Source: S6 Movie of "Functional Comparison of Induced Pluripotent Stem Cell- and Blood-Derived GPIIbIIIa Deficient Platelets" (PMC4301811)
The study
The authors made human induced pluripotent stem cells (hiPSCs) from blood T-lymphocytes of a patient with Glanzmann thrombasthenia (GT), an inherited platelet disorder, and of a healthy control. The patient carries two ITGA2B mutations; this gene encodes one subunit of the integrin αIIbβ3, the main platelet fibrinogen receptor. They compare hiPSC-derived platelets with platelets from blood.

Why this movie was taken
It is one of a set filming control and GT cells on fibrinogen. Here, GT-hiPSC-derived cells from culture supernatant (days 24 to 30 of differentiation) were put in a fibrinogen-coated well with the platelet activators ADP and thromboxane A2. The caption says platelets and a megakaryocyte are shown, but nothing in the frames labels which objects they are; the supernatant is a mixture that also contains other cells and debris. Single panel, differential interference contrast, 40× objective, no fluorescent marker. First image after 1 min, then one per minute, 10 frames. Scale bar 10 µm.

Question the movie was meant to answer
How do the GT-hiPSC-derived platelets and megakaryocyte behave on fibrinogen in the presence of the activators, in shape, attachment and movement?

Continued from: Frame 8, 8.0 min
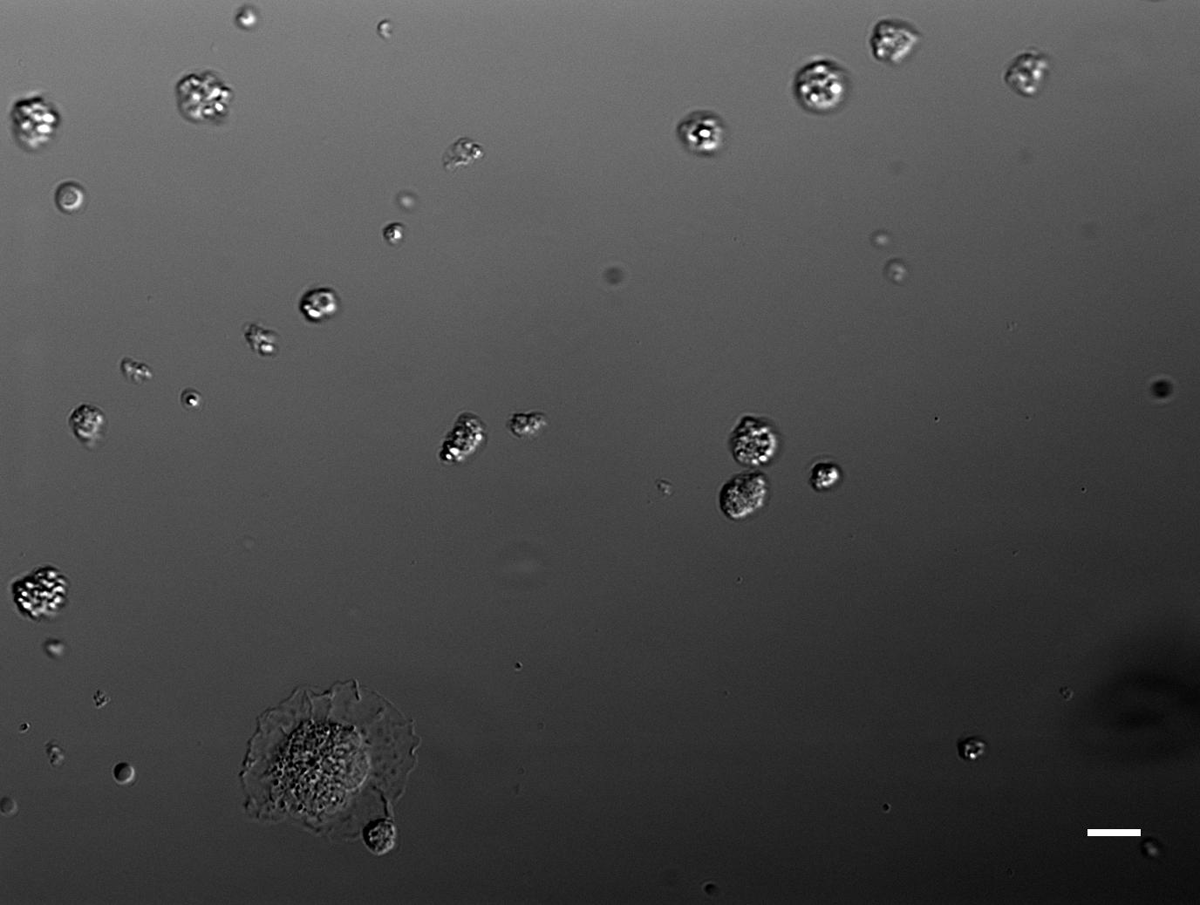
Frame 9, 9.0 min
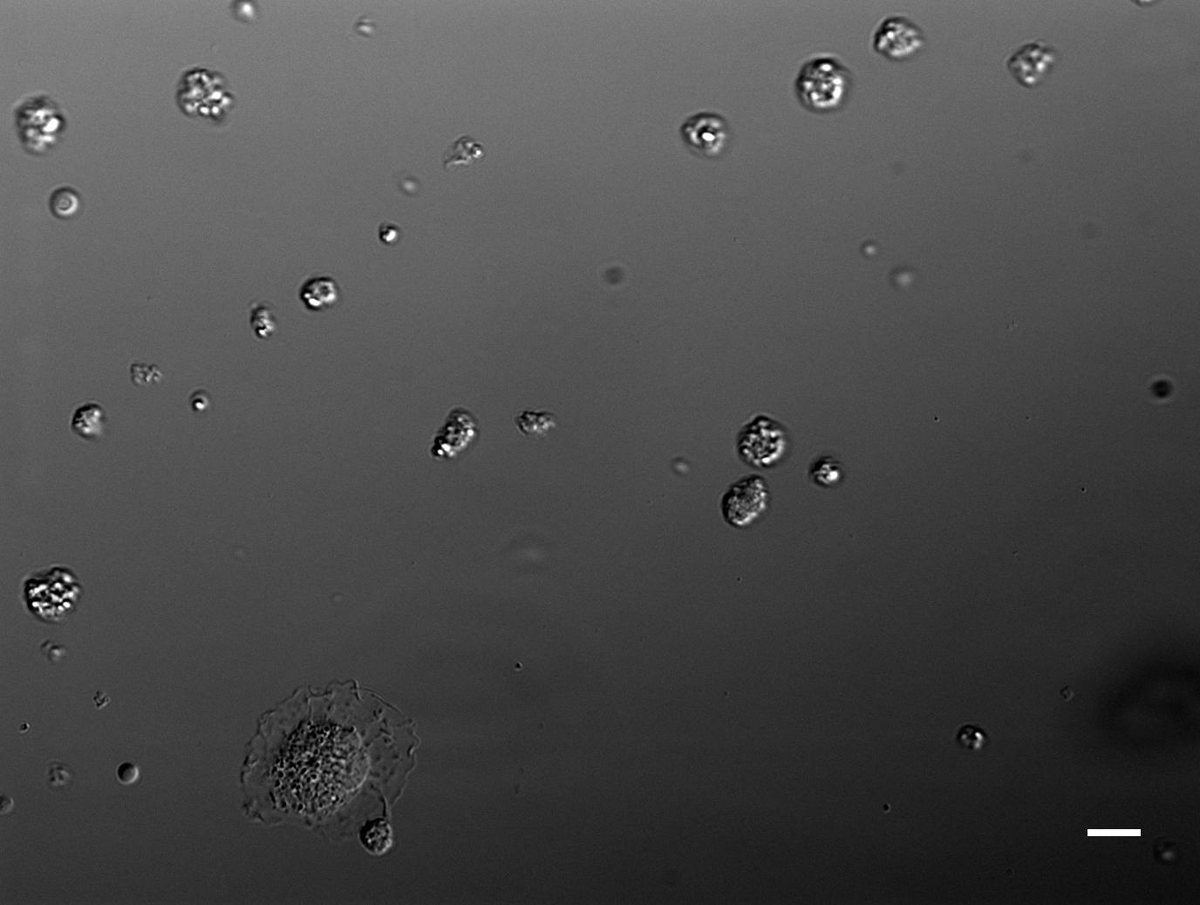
Loss of anchorage still dominates after nine minutes with the activators. The upper-right wedge-shaped cell now looks rounded after a small shift, so its wedge was probably one view of a tumbling cell, and my 8 min reading of a fixed irregular outline was too firm. The clumped fragment turns and travels about 3.5 µm, the lobed rod moves about 2 µm, and a small fragment left of the paired granular cells moves about 5 µm. The pair's gap widens again, giving no evidence of a stable bond.

Two small bodies do stay put. The leaf-like particle holds its place and tapered outline, and the textured body near the spread cell keeps its position and orientation for a second minute. Both are probably attached, but neither grows or forms a lamella, so adherent fragments explain them as well as platelets would.

The spread cell withdraws its lower margin next to the rounded neighbour by about 0.7 µm while its upper-right edge still pushes outward. The neighbour shifts less than 1 µm and the line between them persists, consistent with a flexible tether. The cell is remodelling its edge without migrating, though which integrin supports its adhesion remains unknown.

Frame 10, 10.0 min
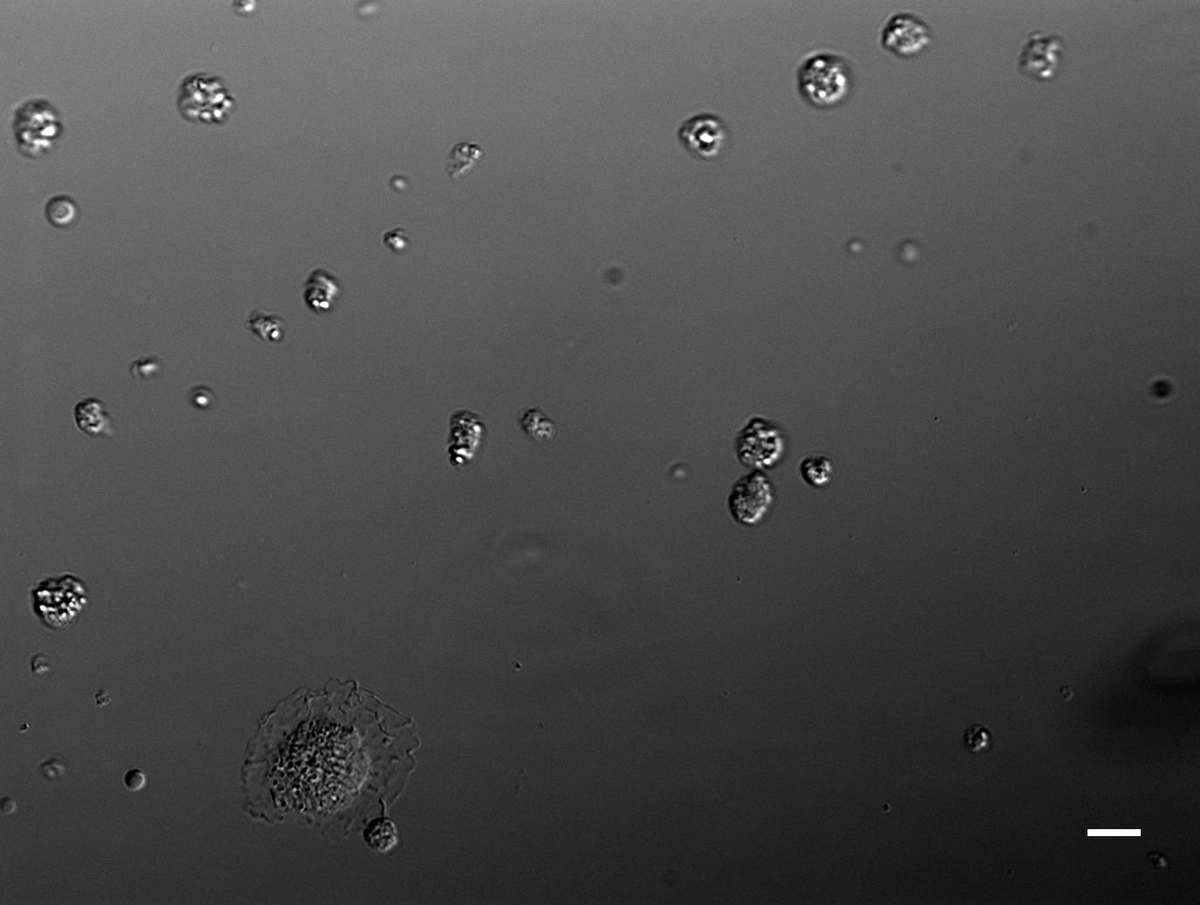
Ten minutes with ADP and thromboxane A2 end without any newly spread cell, so activation has not led to platelet-like spreading in most of these cells and fragments. Most still move about 1–2 µm, a few small ones up to 5 µm, and many turn: the elongated granular cell mid-field rotates again, the lobed rod at left narrows as if edge-on, and the upper-right cell changes outline as it moves. The paired granular cells touch again, so their contact remains intermittent.

The leaf-like particle pivots, its tapered end swinging 2–3 µm while its granular end stays nearly fixed. That locates its attachment at the granular end and argues against a sheet gripping the floor over its whole area.

The spread cell's lower margin draws in by nearly another 1 µm, and fresh folds cross its upper-right lamella. Since 1 min the left and lower edges have each lost about 2 µm and the upper-right has gained 1–1.5 µm, yet its covered area is almost unchanged and its granular body has not moved. This probable megakaryocyte therefore balances protrusion against retraction instead of spreading further or migrating. Its rounded neighbour stays within about 1 µm, still joined by the line. Impaired αIIbβ3 fits the poor attachment elsewhere, but this movie alone cannot separate it from poor viability or non-platelet identity.

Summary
Platelets grip fibrinogen mainly through αIIbβ3. ADP and thromboxane A2 raise the integrin's affinity, and bound integrin signals to actin, normally producing filopodia and a lamella; in other work, platelets that spread on fibrinogen started a lamella about a minute after contact (PMC7281675). Here most small cells and fragments moved, turned or changed focus from 1 to 10 min without flattening. Their typical step was about 1.5 µm per minute, with a shared drift of 4–5 µm over the movie, so Brownian motion plus slow flow explains them better than crawling. A leaf-like particle stayed in place, flipping between a sliver (1, 4 min) and a broad face (2, 6–9 min), then pivoted at 10 min: a hinged flat body, not a spreading platelet. A textured 4 µm fragment stopped shifting after 7 min, also without spreading.

One large cell, probably the megakaryocyte, was already spread at 1 min and stayed anchored, but its lamella was active throughout. The left and lower edges withdrew by about 2 µm, the upper-right edge advanced by 1–1.5 µm and folds came and went, with almost no change in area.

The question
The movie answers partly. The probable megakaryocyte is attached and broadly spread before filming starts, then remodels its edge without net spreading or migration. Platelet-sized bodies mostly stay unspread and move passively, and the two that hold still form no new lamella.

The companion films argue against reading this as a general GT failure. In S3, loose bodies among control cells also drift without spreading, while S5 and S7 show GT-hiPSC-derived and GT blood platelets attached and reshaping lamellae. Loose bodies here may simply be dead, immature or not platelets. No period without activators is shown, so their effect cannot be isolated.

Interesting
First, the large cell retracts on two sides and advances on another while its body stays put (1–10 min). I am confident of the edge changes but not of the integrin. αIIbβ3 antagonists were reported almost to abolish adhesion and spreading of human megakaryocytes on fibrinogen (PMC3335122), so residual αIIbβ3 is a serious candidate; αvβ3, or a non-megakaryocyte identity, would also explain it. CD41/CD42b staining, selective blockade and paxillin imaging would decide.

Second, a fold of the margin reaches the rounded neighbour from the start and becomes a distinct line by 7 min, lasting to 10 min. It could be a stretched membrane strand, a retraction fibre or a cytoplasmic bridge. A link is moderately likely, its type unknown; membrane and actin dyes, faster imaging and gentle flow would distinguish them.

Third, the paired granular cells stay close while their gap opens and closes, but they drift about as far, and in the same direction, as the loose cells around them. Shared flow is therefore enough to explain the association, and weak cohesion is only a possibility. A flow challenge would test it.

